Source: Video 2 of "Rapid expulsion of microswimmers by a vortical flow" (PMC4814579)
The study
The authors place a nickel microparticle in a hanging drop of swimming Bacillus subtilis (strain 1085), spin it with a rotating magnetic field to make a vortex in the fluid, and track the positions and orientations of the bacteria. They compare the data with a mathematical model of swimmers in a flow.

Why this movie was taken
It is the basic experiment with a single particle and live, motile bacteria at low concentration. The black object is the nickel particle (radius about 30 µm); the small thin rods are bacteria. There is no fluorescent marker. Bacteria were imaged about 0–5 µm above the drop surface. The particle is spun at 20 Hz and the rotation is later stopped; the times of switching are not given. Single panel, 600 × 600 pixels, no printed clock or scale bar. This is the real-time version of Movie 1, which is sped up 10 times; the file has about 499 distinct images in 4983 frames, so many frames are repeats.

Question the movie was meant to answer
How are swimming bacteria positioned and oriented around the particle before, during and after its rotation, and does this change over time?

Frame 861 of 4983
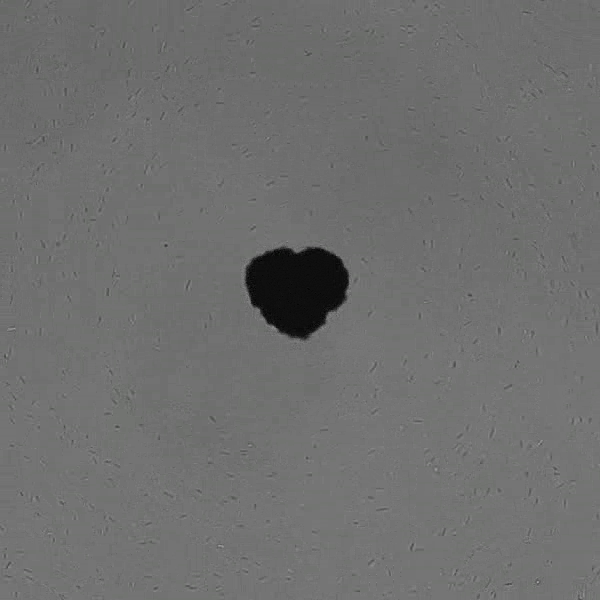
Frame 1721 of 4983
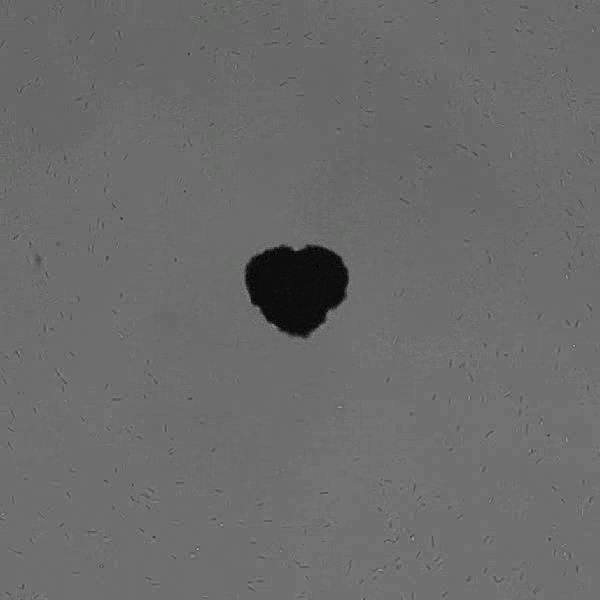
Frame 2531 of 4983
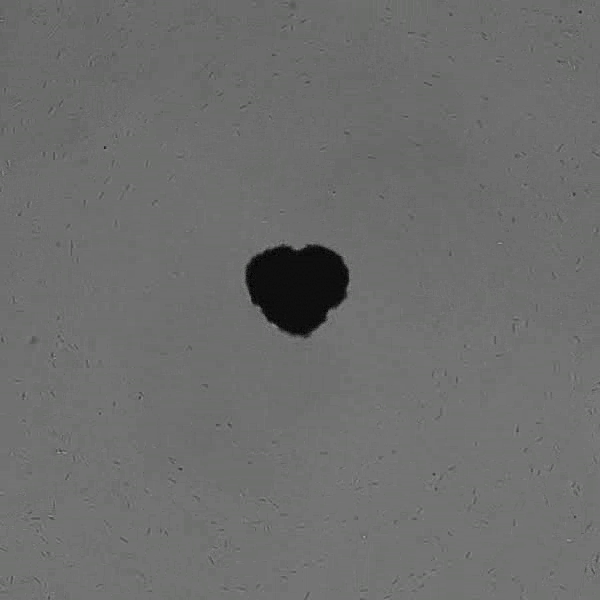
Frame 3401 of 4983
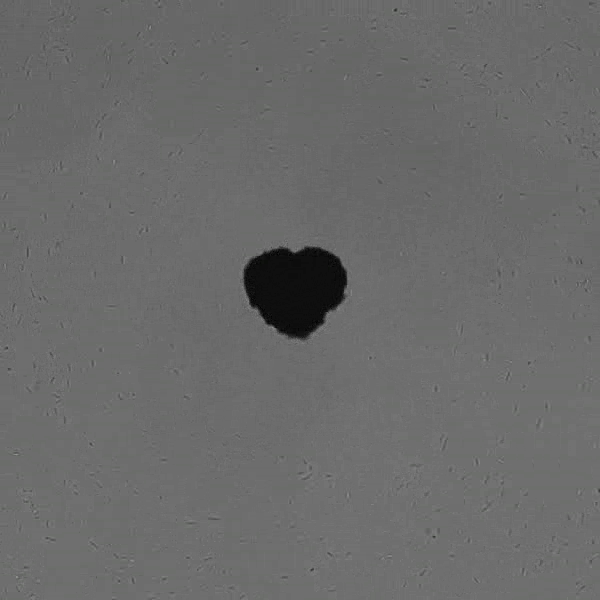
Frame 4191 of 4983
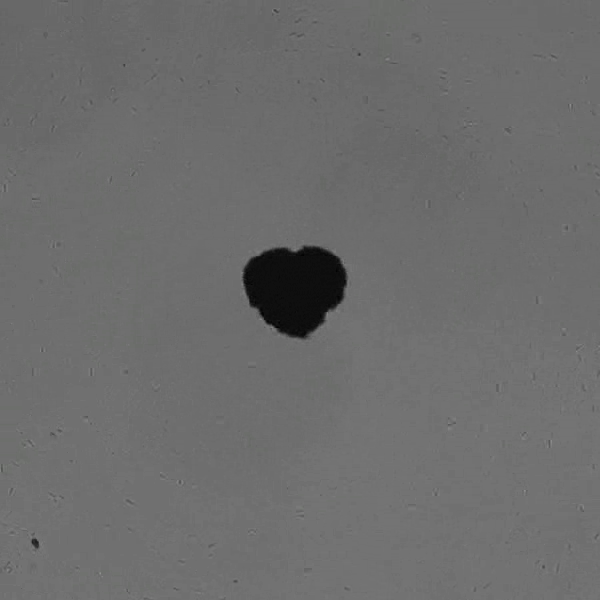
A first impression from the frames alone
A passive out-of-focus tracer may spiral slowly outward, hinting at secondary flow. Seen, by eye on the contact sheets: a similar smudge recurs at many angles (143, 427, 997, 1139, 1281, 1708, 1721, 1993, 2531, 3842, 3985, 4127). Its distance from the particle centre seems to rise from roughly 5 to nearly 6 particle radii. Its angle also advances less per frame late (3842–4127) than earlier (997–1281), as expected if the same body had moved out into slower flow. Earlier notes judged drifting specks over short stretches and called their distance constant; a slow drift would be missed there. Inference: weak outward secondary flow exists, at least at this depth. Established: inertial pumping by a spinning body draws fluid in at the poles and out at the equator and grows with about the square of the spin rate. The killed-cell control ran at half the rate, so it would underestimate this contribution about fourfold. The same inflow might feed cells to the underside of the particle.

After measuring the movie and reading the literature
One passive speck slowly spirals outward around particle
One out-of-focus speck circling the spinning nickel particle moved steadily outward by about four-fifths of a particle radius in roughly two and a half minutes, but a second speck stayed at its distance for most of that time, so the cause is not settled.

The tests that would identify the cause either could not be run or came out against the suggestion. The record with rotation off is too short, and the specks and the particle drift together in it. The spin-rate comparison shows no weaker drift per turn at half the rate. And not all passive bodies drift alike.

The observation itself holds for one body. The first reader saw a faint smudge circling the nickel particle and suspected a slow outward spiral. Tracked with the particle position removed, body A goes from 5.3 to 6.0 particle radii in 14–15 turns, 8.6 px per 1000 frames (95% interval 7.8–9.4). Its angular speed falls by a quarter, as expected on entering slower fluid. Its phase is continuous across all eight detection gaps tested. An artificial smudge at constant radius gave no drift, and one with the measured drift returned it.

The count is 1 of 3 for sustained, well-measured drift. Body B moved outward early, then stayed near 6.1 radii: -0.44 px per 1000 frames, interval -1.0 to 0.5, although its track has gaps. Dark speck C drifts weakly outward but is seen in only parts of its orbit. A blind search for orbiting bodies found no further persistent drifter.

A spinning body throws fluid outward at its equator. My unbounded estimate is about 1 µm/s here; A moves at 0.10–0.23 µm/s. Direction and available strength fit; size and fall-off with distance do not, unless depth and the drop surface reduce the flow, which is inference. In the killed-cell movie at 10 Hz, 4 of 4 tracers with at least 1.8 turns go outward, but 3 of 8 go inward under a looser cut, and the particle wanders. A clump changing depth, or flow from evaporation, therefore remain open.

The source paper plots only tangential flow and assumes closed streamlines; its three figures show no passive drift. The nearest paper opened, by the same group, describes inertial outflow and trapping beneath the particle at 100–400 Hz (PMC5883006). What remains as new is one slow drift at 20 Hz. It does not threaten the paper's conclusion: from its model, swimming cells should leave at several µm/s (inference). Beads at known depths, tracked with rotation on and off at several rates, would decide the cause.

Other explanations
1. Body-specific motion (a clump rising, sinking or changing depth in the curved drop): about 0.3. For: B stops while A moves; B becomes sharper late; the body taken as A changes focus after the stop. Against: A's width and contrast stay roughly constant during rotation.

2. Spin-independent drop flow (evaporation, Marangoni): about 0.2. For: open hanging drop; per-turn drift no smaller at half the rate in Movie 6. Against: B's near-zero late drift. Rotation-off test unusable.

3. Different bodies, centre error or tracking artefact: about 0.05. Against for A: phase continuity, fitted centre, injection. For: other bodies do orbit nearby and detection has gaps.

4. Self-propelled clump: about 0.04. A appears as a diffuse blob in Movie 1, but no motility test was possible.

5. Centrifugal migration of a dense body: under 0.01; my estimate is below 1e-4 µm/s.

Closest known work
Nearest: PMC5883006 (opened, passages read), same group, 2018. Same: a 60 µm nickel particle in a pendant drop, inertial outflow at the equator, poleward inflow, stagnation ring and trapping of cells beneath. Differs: 100–400 Hz, computed flow; no passive-tracer drift in the passages read. What is left as new: one measured outward drift, about 0.1–0.2 µm/s, of a single body at 20 Hz.

PMC4814579 (source; opened): closed-streamline model at 20 Hz, tangential speed only.

PMC10672922 (tea-leaf secondary flow) and PMC9536018 (Marangoni ring): seen as search abstracts only, not opened; related flows in other geometries.

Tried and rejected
Movie 1 tracking: swamped by rods, caption and mixed playback speed (a check also ran out of memory). Movie 6 tracers beyond 5.5 R: radial motion depends on angle as the particle translates; mixed signs. Post-stop drift: uninformative. Blind search for more bodies: no further persistent drifting body. Literature searches found nothing closer than PMC5883006.

Measurements against my reading: B stationary after frame 1100; Movie 6 drift per turn not lower at half the rate and 3 of 8 tracers inward with the looser cut; speed 5–10 times below the inertial estimate.

